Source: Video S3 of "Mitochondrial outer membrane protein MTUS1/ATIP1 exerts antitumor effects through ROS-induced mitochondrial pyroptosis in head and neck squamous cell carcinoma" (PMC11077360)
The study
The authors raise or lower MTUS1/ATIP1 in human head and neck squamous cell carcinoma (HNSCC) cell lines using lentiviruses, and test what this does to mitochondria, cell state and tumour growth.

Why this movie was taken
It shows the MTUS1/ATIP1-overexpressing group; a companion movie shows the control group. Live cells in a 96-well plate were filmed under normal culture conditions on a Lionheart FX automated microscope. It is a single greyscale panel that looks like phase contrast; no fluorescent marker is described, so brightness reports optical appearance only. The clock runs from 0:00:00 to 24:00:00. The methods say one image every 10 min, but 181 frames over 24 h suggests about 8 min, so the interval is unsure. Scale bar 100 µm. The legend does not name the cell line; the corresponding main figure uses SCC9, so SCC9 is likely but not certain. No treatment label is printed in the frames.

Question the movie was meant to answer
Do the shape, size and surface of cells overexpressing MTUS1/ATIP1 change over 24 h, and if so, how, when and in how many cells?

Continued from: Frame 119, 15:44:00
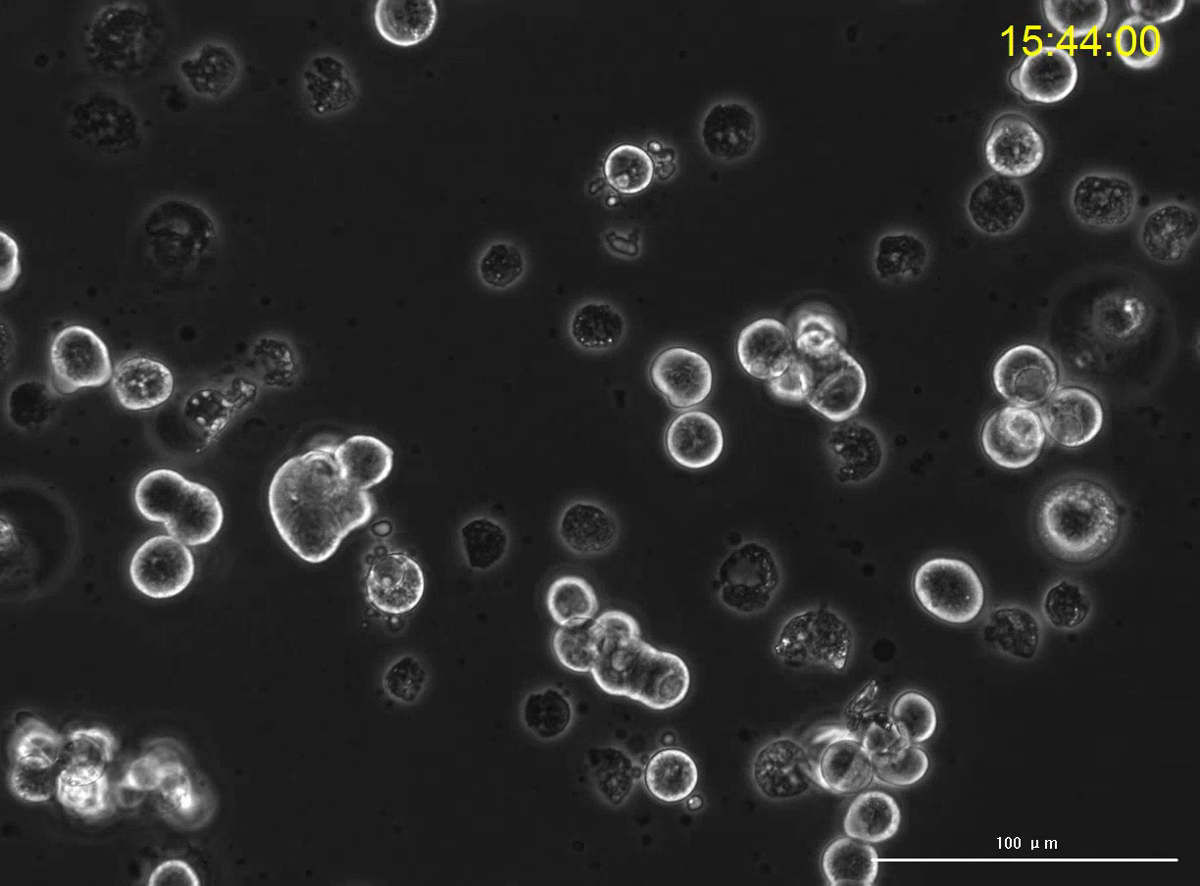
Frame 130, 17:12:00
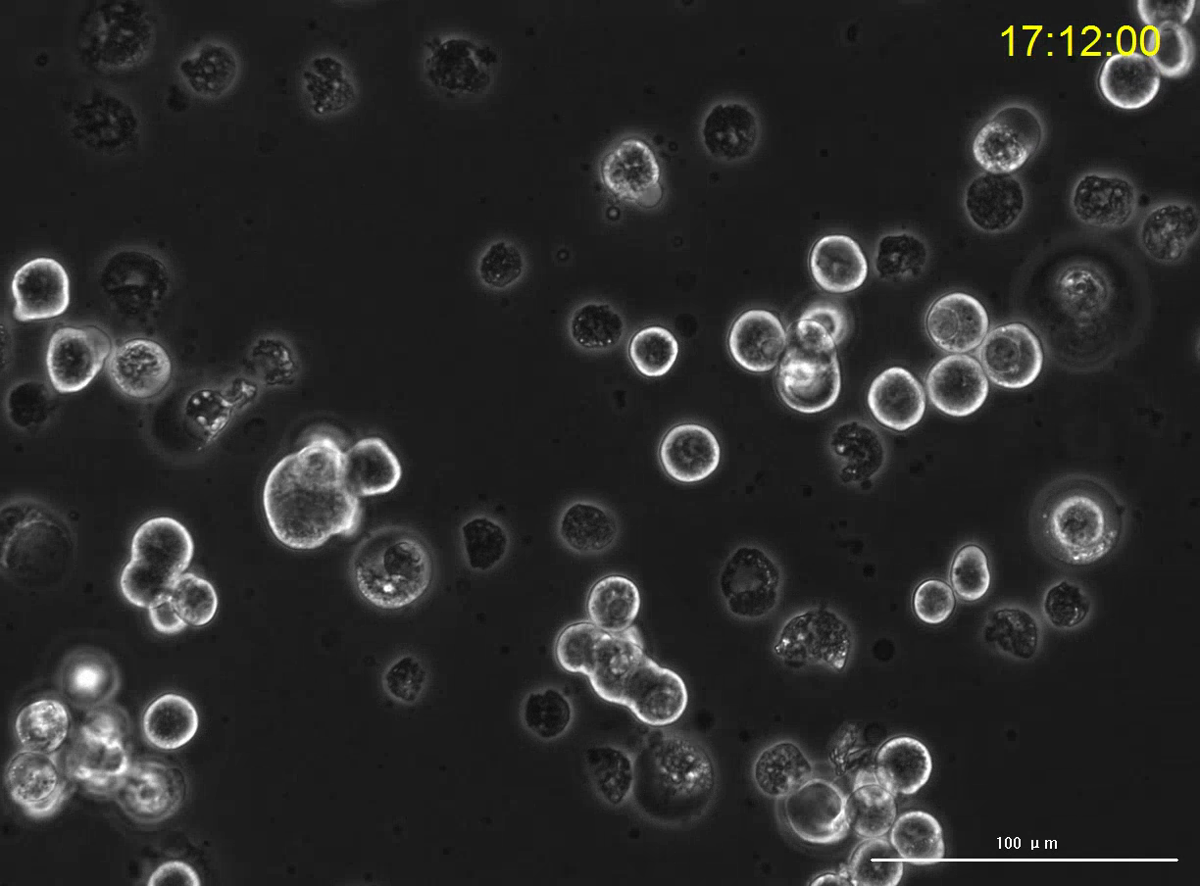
All three cells that had smoothed after shedding vesicles now fail, so vesicle release looks like a stage before lysis rather than lasting repair. The lower-centre cell stays refractile to 16:32, turns granular at 16:40 and balloons from about 17 to 28 µm by 17:12. The cell beside the left chain swells more gradually, from about 19 to 26 µm; the upper-centre one becomes granular at 16:56, then enlarges and blebs. The upper-right cell that had roughened, shrunk and smoothed follows the same course more slowly: its clear cap grows into one persistent bleb from 16:00, as if its cortex cannot pull the membrane back. Budding, shrinkage, then swelling fits apoptosis passing into secondary necrosis, though other lytic death remains possible.

Round bodies re-emerge from the left teardrop, weakening complete fusion. By 17:04 the lower-right oval and the round cell below the left dumbbell are each a smaller dumbbell, and by 17:12 two smaller cells lie in each place; a furrow through a single cell makes division likely. The right-hand enclosed body keeps a clear bright rim, consistent with an intact cell beside host debris. Many cells remain refractile and unspread.

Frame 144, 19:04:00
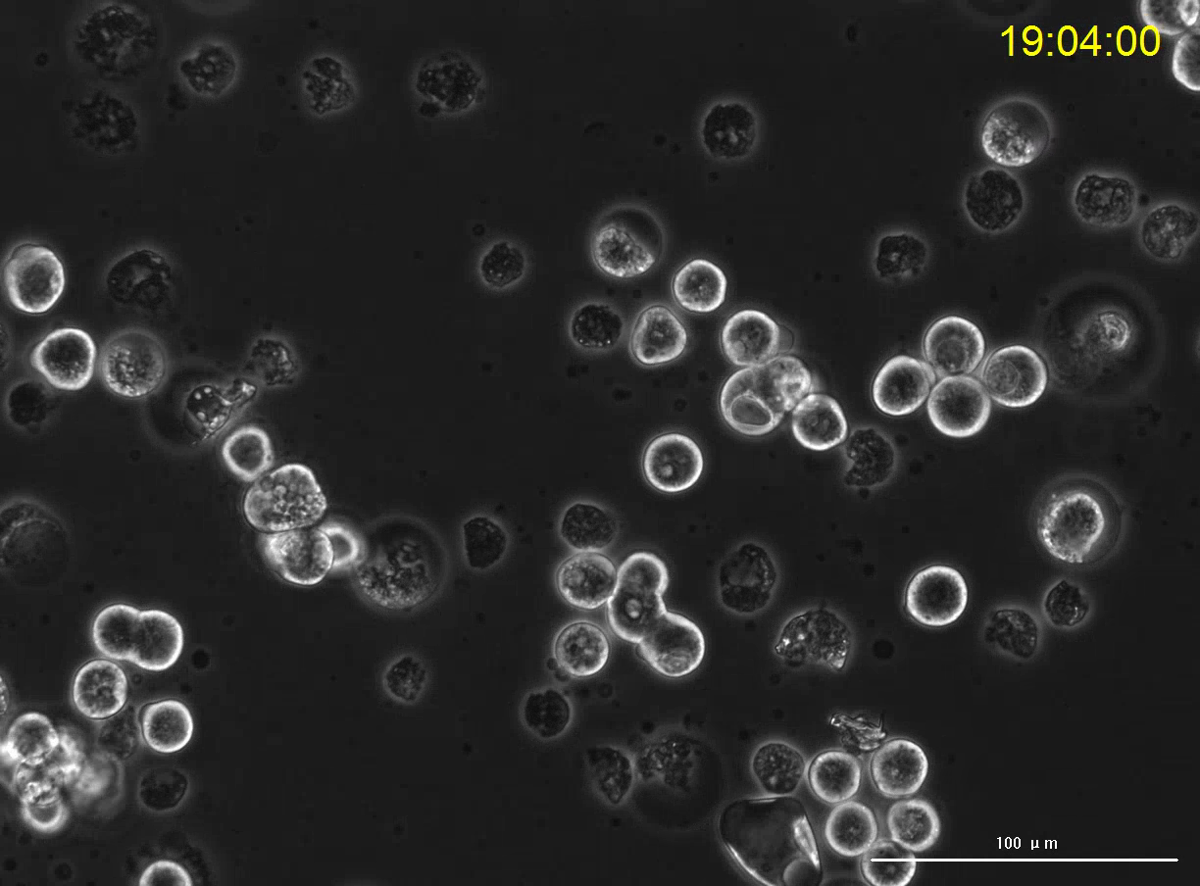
Apparent divisions now reverse. The two small lower-right cells overlap from 17:44, can still be told apart at 18:16 and form one smooth cell by 18:24; its roughly 20 µm diameter nearly matches their combined volume. The pair below the left dumbbell also becomes one cell by 17:52, turns lobed with nearby vesicles at 18:24, then rounds up. Either the last bridge was never cut and the furrow regressed, probably leaving binucleate cells, or the daughters pressed into one outline; fusion or engulfment would look similar. Integrin adhesion is normally required for the final cut (PMC6702736), so poor anchorage could contribute.

The left teardrop stays a large, smooth body until 18:24, then resolves by 18:48 into two granular cells with smaller ones beside them, the upper of the two now packed with vacuoles. This favours reversible cadherin-type compaction over fusion.

Water control keeps failing. The upper-centre cell balloons to about 24 µm, and the upper-right cell's clear bleb expands until its granules lie to one side. The lower-centre balloon pales by 18:08, leaving a granular remnant, probably after rupture. Many cells remain refractile and unspread.

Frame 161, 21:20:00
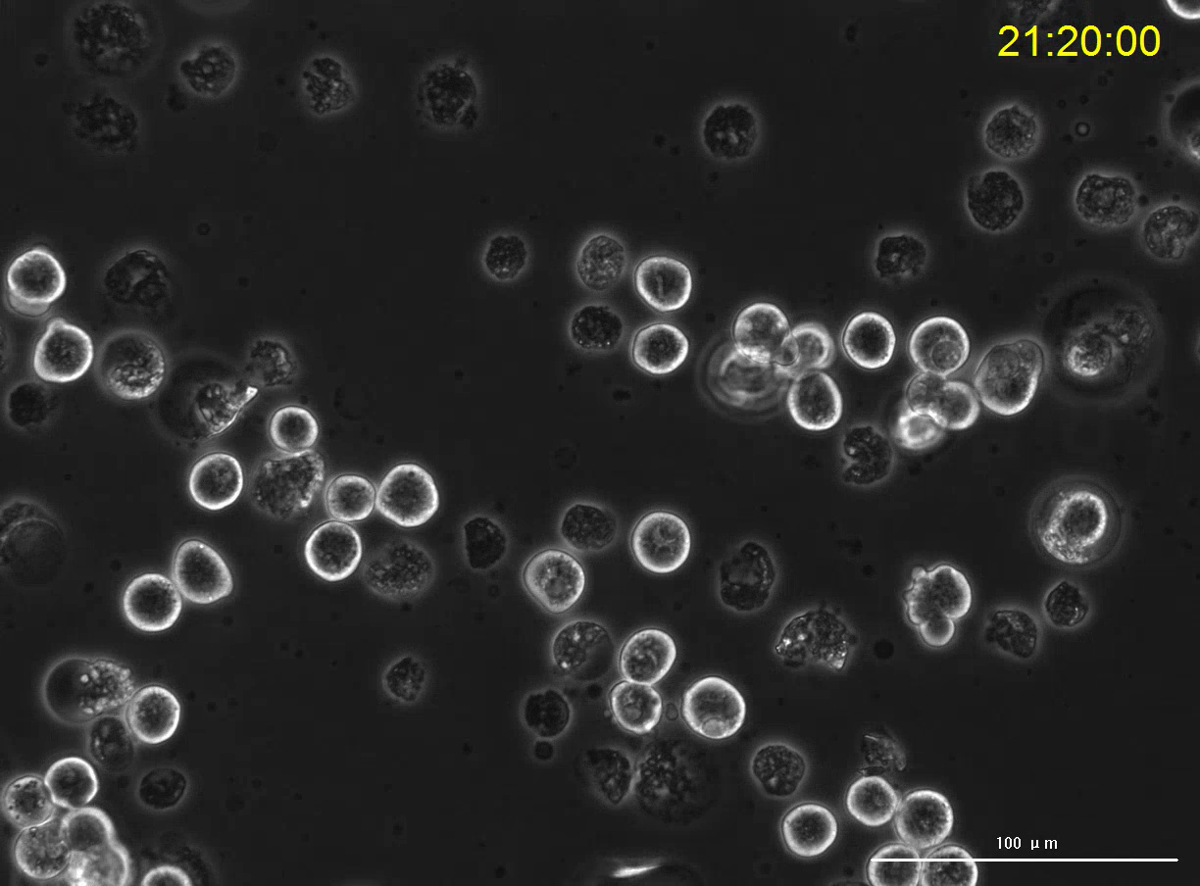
The cells continue from cortical failure to loss of water control. The isolated lower-right cell, probably the one re-formed from two small cells, raises single blebs at 20:00 to 20:08 and again at 20:56, each gone within two frames, and is covered in blebs by 21:20. Its rim stays refractile, so its membrane is probably still sealed while cortical contraction pushes cytoplasm through weak spots, first repairably and then all at once. The cell below the left dumbbell, lobed with vesicles earlier, balloons between 19:52 and 20:16, again linking vesicle release to later failure. A vacuolated cell at lower centre also roughens and has vesicles beside it at 21:20.

The vacuole-packed cell of the former teardrop loses its rim by about 20:32 and becomes a granular body, probably after rupture. The upper-right balloon collapses by 19:52 (about 22 to 17 µm), and the upper-centre one more slowly.

Compacted groups loosen: the left dumbbell and the central lobed group become separate round cells. Both dumbbell halves are already near full size, favouring weakened contacts over division. Many cells remain refractile and unspread.

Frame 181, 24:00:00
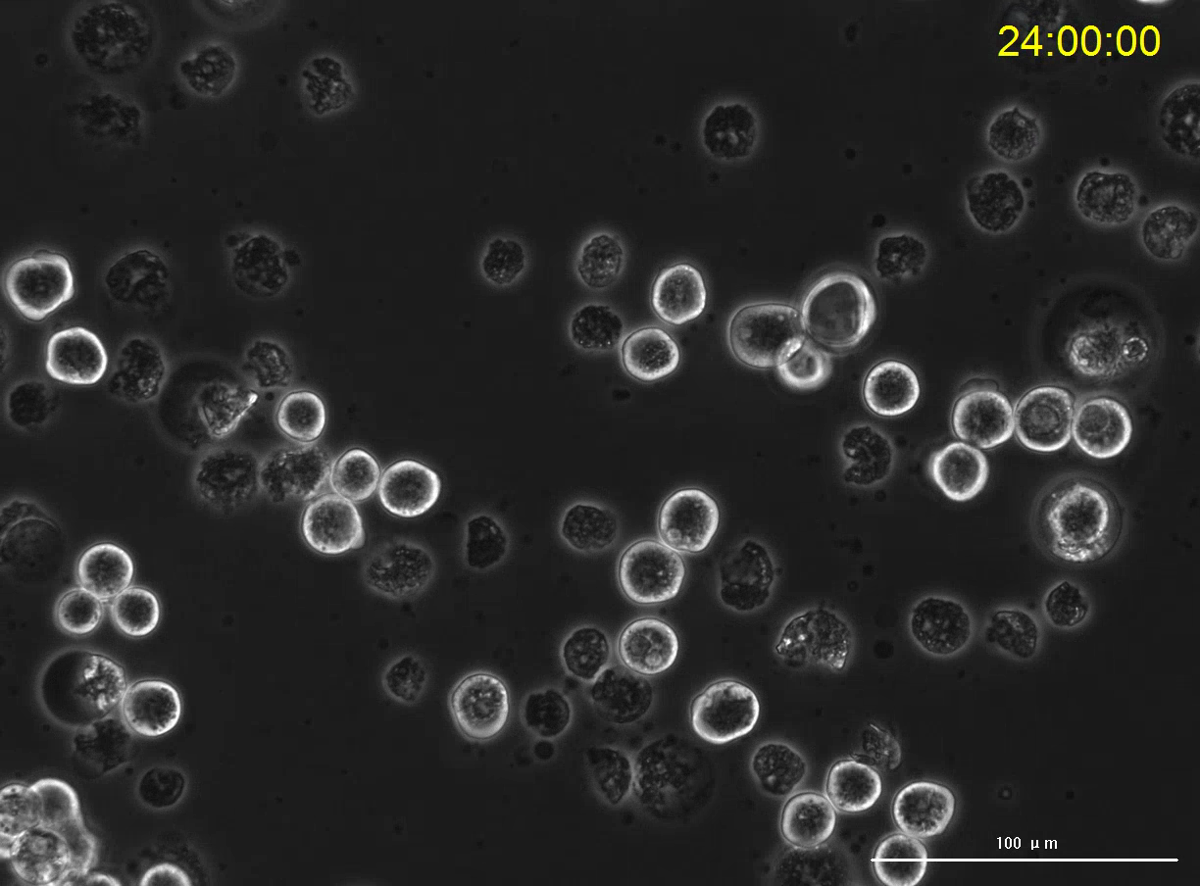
Several cells complete the path from cortical failure to lysis. The blebbed lower-right cell sheds vesicles by 21:44 and is smooth, refractile and about 17 µm at 22:16, but rough at 22:32 and granular and about 25 µm at 22:40. It swells on to 22:56 and is a remnant of about 20 µm by 23:04. Shedding and resealing probably shrink the cell, then water enters and the membrane ruptures. The vacuolated lower-centre cell, also ringed by vesicles at 21:44, balloons at 22:40 and is a remnant by 22:56; a vesicle-shedding cell in the bottom-right group fails by 23:28. A left-chain cell turns granular at 22:08 without visible blebbing.

Some cells still divide. At left, one cell furrows at 21:44 and gives two cells by 21:52, and its larger neighbour divides by 23:04. The first pair closes into one body by 23:28, whereas the second, about 15 µm each, stays apart at 24:00. The right-hand enclosed cell keeps its bright rim, so it has probably outlived its host.

By 24 hours slightly more than half the bodies are granular remnants or ballooned; the rest stay refractile and unspread. In the companion control, a sparser group of cells partly spreads and no new ghosts appear, which links the staggered lysis to the overexpressing group without proving its cause.

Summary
Intact carcinoma cells use ATP-driven ion pumps, a sealed membrane and an actomyosin cortex to hold their volume. In this movie that control fails cell by cell, while almost no cell spreads. At 0:00 most cells are round, refractile and about 20 µm across, though a few are already vacuolated, blebbed or lysed. Many cells bleb, shed vesicles, shrink and turn smooth; some turn granular without visible blebbing. They then balloon to 25–33 µm, probably as water enters, and collapse to granular remnants, probably after rupture. Blebbing is not always fatal: one large cell blebbed from about 3:30 and was smooth by 6:32. Vesicle shedding was worse, since cells smoothed afterwards but swelled about one to three hours later (6:00–6:56, 15:20–16:56, 21:20–22:40). Giant vacuoles fused and enlarged, and one such cell, sealed for hours, probably ruptured near 11:00. Intact cells formed changing clusters, and several apparent divisions reversed. Staggered lytic death or secondary necrosis fits best; shape cannot name the pathway.

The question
Yes, shape, size and surface change. Individual cells go from smooth to blebbed or granular, swell, then shrink and lose refractility. Comparing 0:00 with 5:52, 9:12 and 24:00, granular or ballooned bodies rise from a few to roughly a quarter, a third and slightly over half, by rough count because cells drift and overlap. Onset is continuous from the first two hours. The area of bright, refractile rim falls to about half over 24 h. In the companion control it does not fall, no new ghosts appear, and several cells spread by 24 h, so neither seeding nor culture alone explains the lysis. The control field is much sparser, however, and each group is one field. The authors label the overexpressing movie pyroptosis; ballooning before collapse is compatible with that, but without a membrane-integrity dye, a death-pathway marker or a confirmed expression level, neither the pathway nor the cause is shown here. The best single-cell sequence runs from 21:20 to 23:04.

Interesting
First, shedding vesicles, shrinking and smoothing preceded swelling in more than a dozen cells followed. This could be temporary membrane repair, since ESCRT-III can remove gasdermin pores (PMC9592600), or apoptosis turning lytic, since caspase-3 can cleave gasdermin E to open pores (PMC7595122). I am confident of the order, not the mechanism. Annexin V, a membrane-impermeant DNA dye and a caspase-3/7 reporter, with caspase, MLKL or gasdermin loss, would separate them.

Second, a cell enclosed at right outlasted its host's apparent rupture (11:28–11:44). Its rim dulled at times but was bright at 24:00. Enclosure and survival are both likely. Two-colour membrane labels, a viability dye and confocal stacks would test them.

Third, refractile cells drift unspread, and at least four that split became one body again (by 8:40, 12:00, 17:52 and 18:24); all four later blebbed or roughened and lysed. Control cells also split and closed up, yet survived, so re-joining alone is not lethal. Integrin adhesion is normally needed to finish cytokinesis (PMC6702736), so weak adhesion might underlie both non-spreading and failed separation, with anoikis possible; that link is a guess. Nuclear and membrane labels on fibronectin-coated wells, at matched density in both groups, would test it.

